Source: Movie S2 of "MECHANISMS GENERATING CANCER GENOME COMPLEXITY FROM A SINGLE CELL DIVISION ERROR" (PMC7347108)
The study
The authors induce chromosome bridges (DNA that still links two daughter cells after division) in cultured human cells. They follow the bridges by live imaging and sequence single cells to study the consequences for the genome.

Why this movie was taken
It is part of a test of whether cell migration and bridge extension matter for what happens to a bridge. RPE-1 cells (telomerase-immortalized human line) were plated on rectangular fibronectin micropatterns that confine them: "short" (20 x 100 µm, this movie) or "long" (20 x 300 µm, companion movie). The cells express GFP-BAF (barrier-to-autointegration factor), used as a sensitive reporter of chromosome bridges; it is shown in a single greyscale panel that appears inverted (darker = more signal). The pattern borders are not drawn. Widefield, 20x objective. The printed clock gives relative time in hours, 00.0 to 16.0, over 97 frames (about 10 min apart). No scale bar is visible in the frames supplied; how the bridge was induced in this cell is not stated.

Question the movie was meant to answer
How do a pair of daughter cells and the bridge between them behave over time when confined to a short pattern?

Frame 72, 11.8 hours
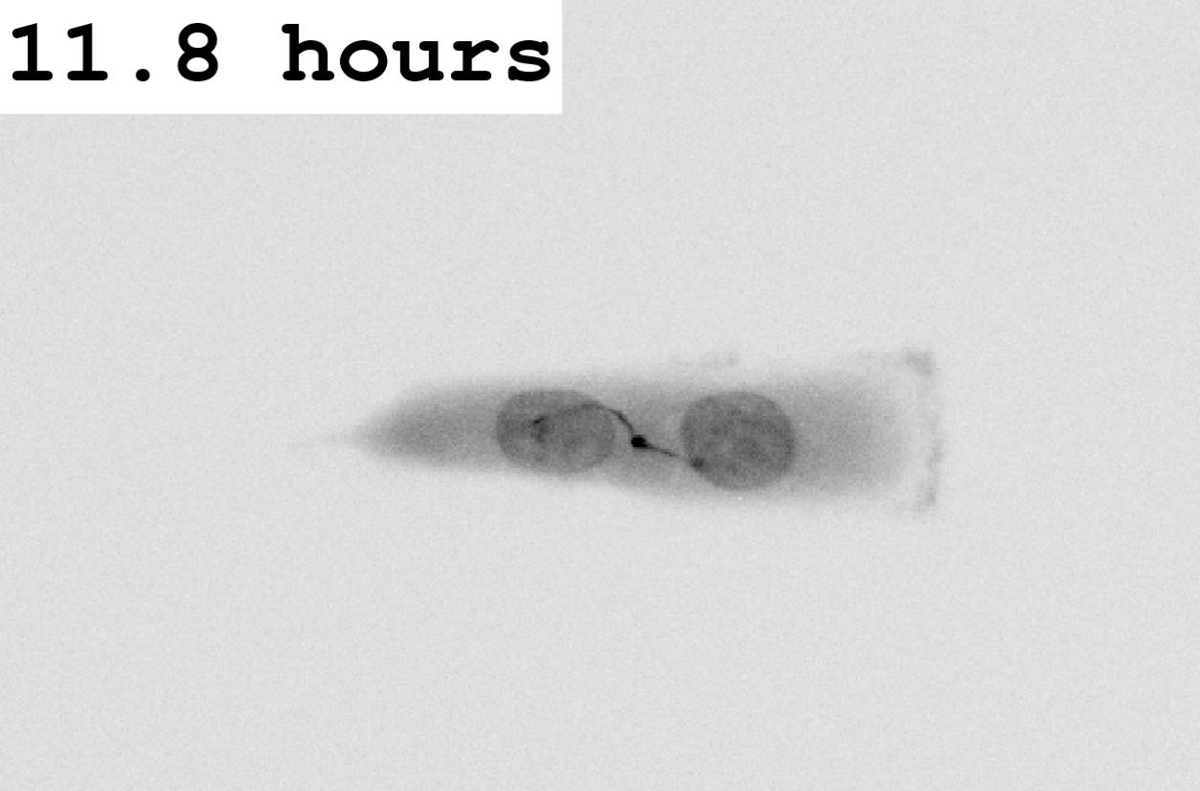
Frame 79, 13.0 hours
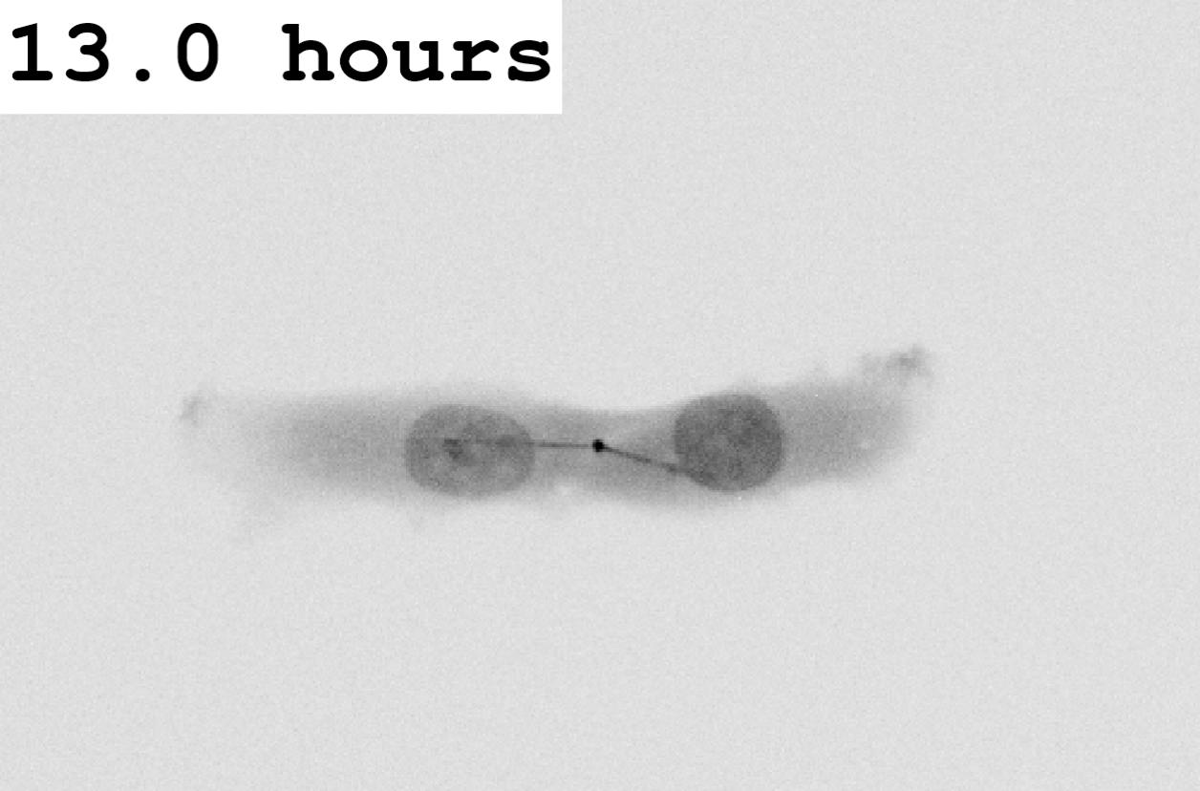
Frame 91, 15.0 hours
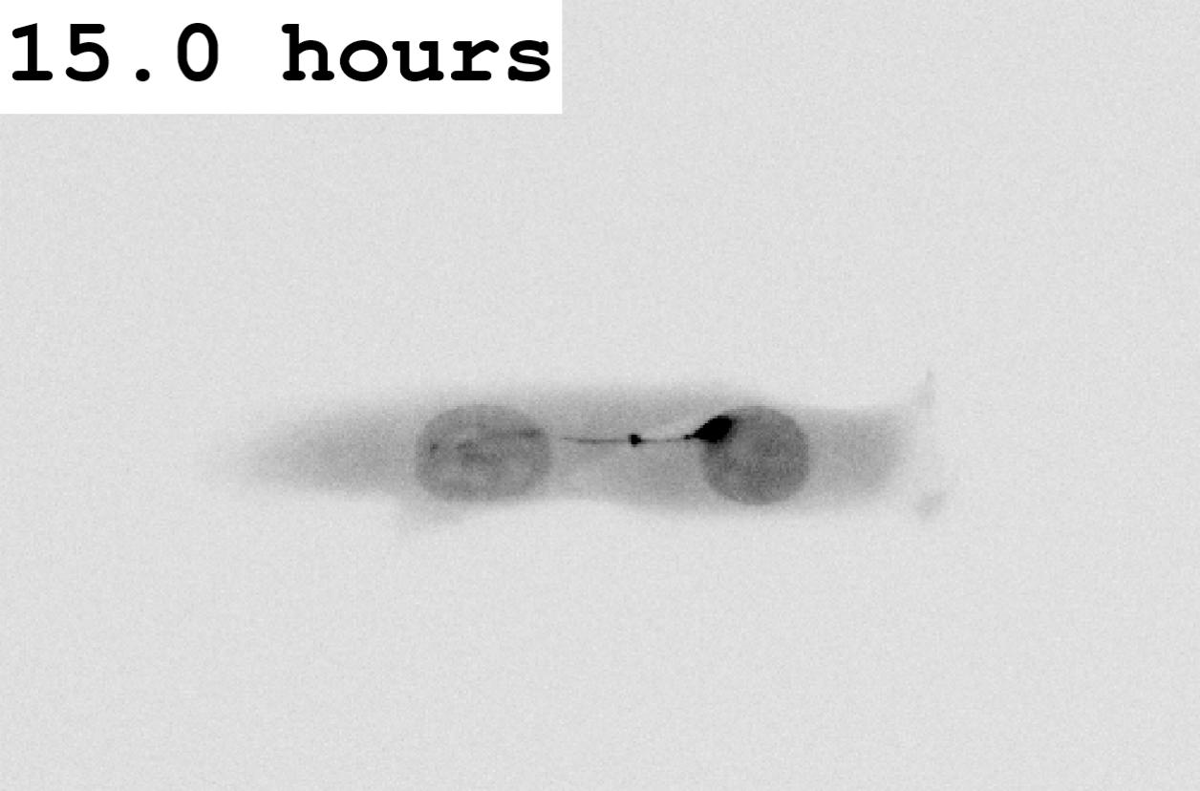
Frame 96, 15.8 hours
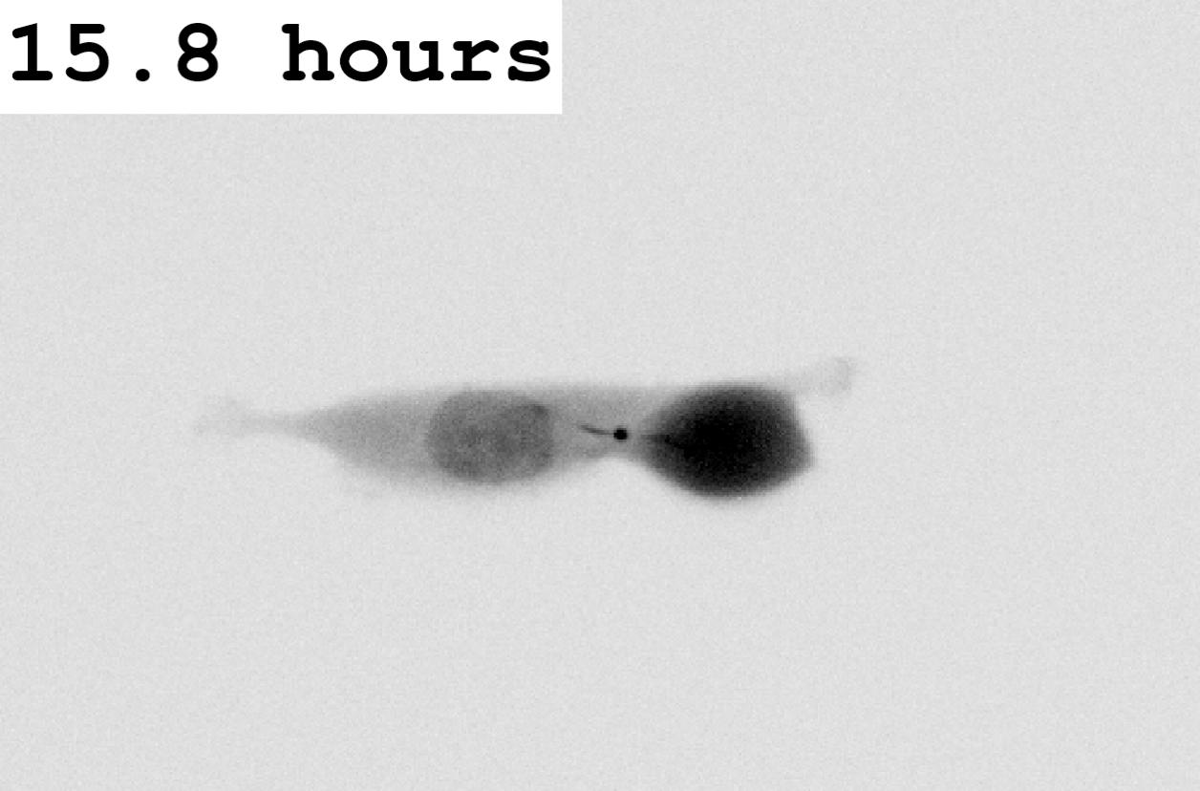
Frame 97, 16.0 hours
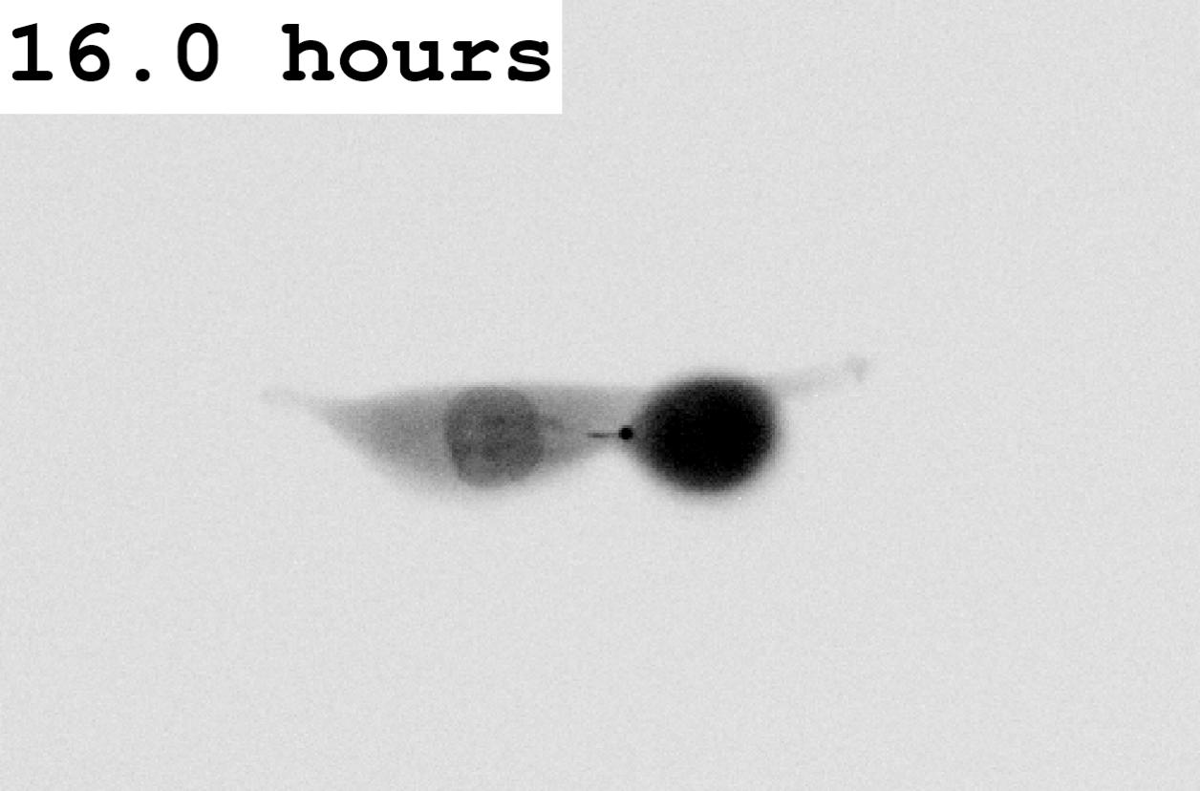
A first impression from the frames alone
A BAF-rich bulb drains GFP-BAF from only one daughter while DNA still joins the nuclei. Seen: an intense spindle-shaped GFP-BAF bulb appears on the sister's side at about 13.8 hours and persists past 15.0. My earlier notes recorded a loss of about a third of the sister's cytoplasmic signal as it formed, with no matching loss in the first daughter. Known: cytoplasmic BAF binds DNA exposed by envelope rupture. Inference: the bulb is a sink for one cell's free BAF, so the cytoplasms are separate or the canal is nearly closed although a strand was traced between both nuclei until 14.8 hours. An exposed bridge could thus reveal abscission status. Thickness changes in widefield could imitate part of the loss.

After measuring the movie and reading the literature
Bridge bulb drains only one daughter at first
In one pair of sister cells, a patch of the DNA bridge suddenly soaked up a DNA-binding protein, and the cell on that side lost over a third of its cytoplasmic signal within ten minutes while its sister lost none for the first half hour, so the two cytoplasms were not mixing freely.

First, what is missing. This is one event in one cell pair. No marker of envelope rupture, membrane or midbody was imaged, no cell was photobleached, and the bulb is saturated, so rupture, abscission and exact transfer of protein cannot be tested here.

What is seen is clear. The pair sits on a short pattern, joined by a bridge. At frame 84 (13.8 h) a spindle-shaped GFP-BAF bulb appears beside the right nucleus, where a dim swelling lay before. In that one frame the right daughter's signal outside the bulb falls 24%, a step 12.8 times usual scatter, while the left changes by +0.9% over frames 84-86. Right cytoplasm falls 35% and then 39%, and its density 38%; left cytoplasm holds. The left result survives moving the split line deeper into the left cell. The background is steady, so focus or bleaching is a poor explanation.

Some measurements go the other way. From frame 87 to 90 the left total slips about 4.5% and its cytoplasm 13%, as the right begins to recover. Left density near the nucleus rises meanwhile and the cells seem to overlap, so this may be boundary error, but slow exchange fits too. The fitted bulb gain falls short of the sister's loss. In Movie S1, the only other movie able to test this (1 of 5 opened), both daughters dim first. Only the right stays low, by about the amount the bridge gains, until its stub retracts. That is compatible, not a clean repeat.

The likely cause is exposure of bridge DNA on one side, trapping that cell's free BAF. This is inference, in line with the supplement's remark that BAF accumulations on bridges resemble those at ruptured nuclei. The first 20 minutes disfavour cytoplasmic mixing faster than about 40 minutes. They do not prove abscission: a narrow canal packed with DNA would do. The sister entering mitosis alone fits separation. That DNA still joined both nuclei is uncertain too, because the link from bulb to sister nucleus is faint.

Fig. 1B prints the bulb without comment. I read only captions of Figs S2D and S4 and could not view them. In the passages read, the source and five other opened papers do not describe one-sided loss, but two key older papers were unreachable. I call it a new case of a known kind: known BAF trapping, here showing that two bridged sisters were not mixing freely.

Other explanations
1. Still-joined cytoplasms with slow exchange (80 minutes or more): not excluded, about 40%, and the later left decline would fit it. This is a sub-case of the best explanation, as is complete separation.
2. Thickness, focus or bleaching: under 5%. One side loses 38% of density in one frame while the left and the background hold. How the z-stack was projected is not known to me, so sums may not be fully thickness-proof.
3. Wrong cell boundary or overlap: under 5% for frames 84-86, since moving the split 60 px into the left cell keeps it flat; splits 20 and 40 px into the right cell pick up the drop, as expected. Likely to matter from frame 87-88.
4. Bulb filled mainly from the sister nucleus: about 10%; over-nucleus signal falls by roughly the overlying cytoplasm lost, and later.
5. Bridge broke beside the sister nucleus and the bulb is its end: about 15-20%. Draining would still be one-sided, but 'while DNA still joins the nuclei' would fail.
6. Bulb is slack or compacted bridge DNA without rupture: about 10%; that should not empty the cytoplasm.

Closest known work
Nearest, opened: PMC7347108 (the source). Same: BAF accumulations on bridges, suspected rupture. Differs: no cytoplasmic pool or daughter comparison in passages read. What is left as new: the size and the initial one-sidedness of the cytoplasmic loss.
PMC9617480 (opened by keyword): BAF, cGAS and lamin C gather at laser-made nuclear ruptures; no bridge or daughters in passages read.
PMC13258145 (opened by keyword): GFP-BAF on chromatin bridges limits cGAS; no one-sided loss in passages read.
PMC8699595 (opened by keyword, review): delayed abscission, interphase envelope rupture and TREX1 on bridges.
PMC12940321 (opened by keyword, review): actin patches and the cytoplasmic canal.
PMC11445188 (opened, no match for depletion terms): rupture imaging.
Not reachable: the 2019 paper on BAF in rupture repair and the 2015 telomere-crisis bridge paper (recalled ids failed, 31, 32). They may already report parts of this. Earlier exchange tests in bridged cells are recalled only.

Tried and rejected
Whole-frame total as conservation test: bulb clips and the total drifts upward. Threshold nuclei merged with cytoplasm; replaced by disc medians. Censored Gaussian fit of the bulb: poor residuals, diverged at frame 91, and its values fall short of the sister's loss. Dot tracking before frame 72 unreliable, not used. Column profiles across the dot noisy; support only. Exchange bound of about 80 minutes from my first draft: withdrawn, since frames 87-90 fit 80-160 minutes if taken at face value.

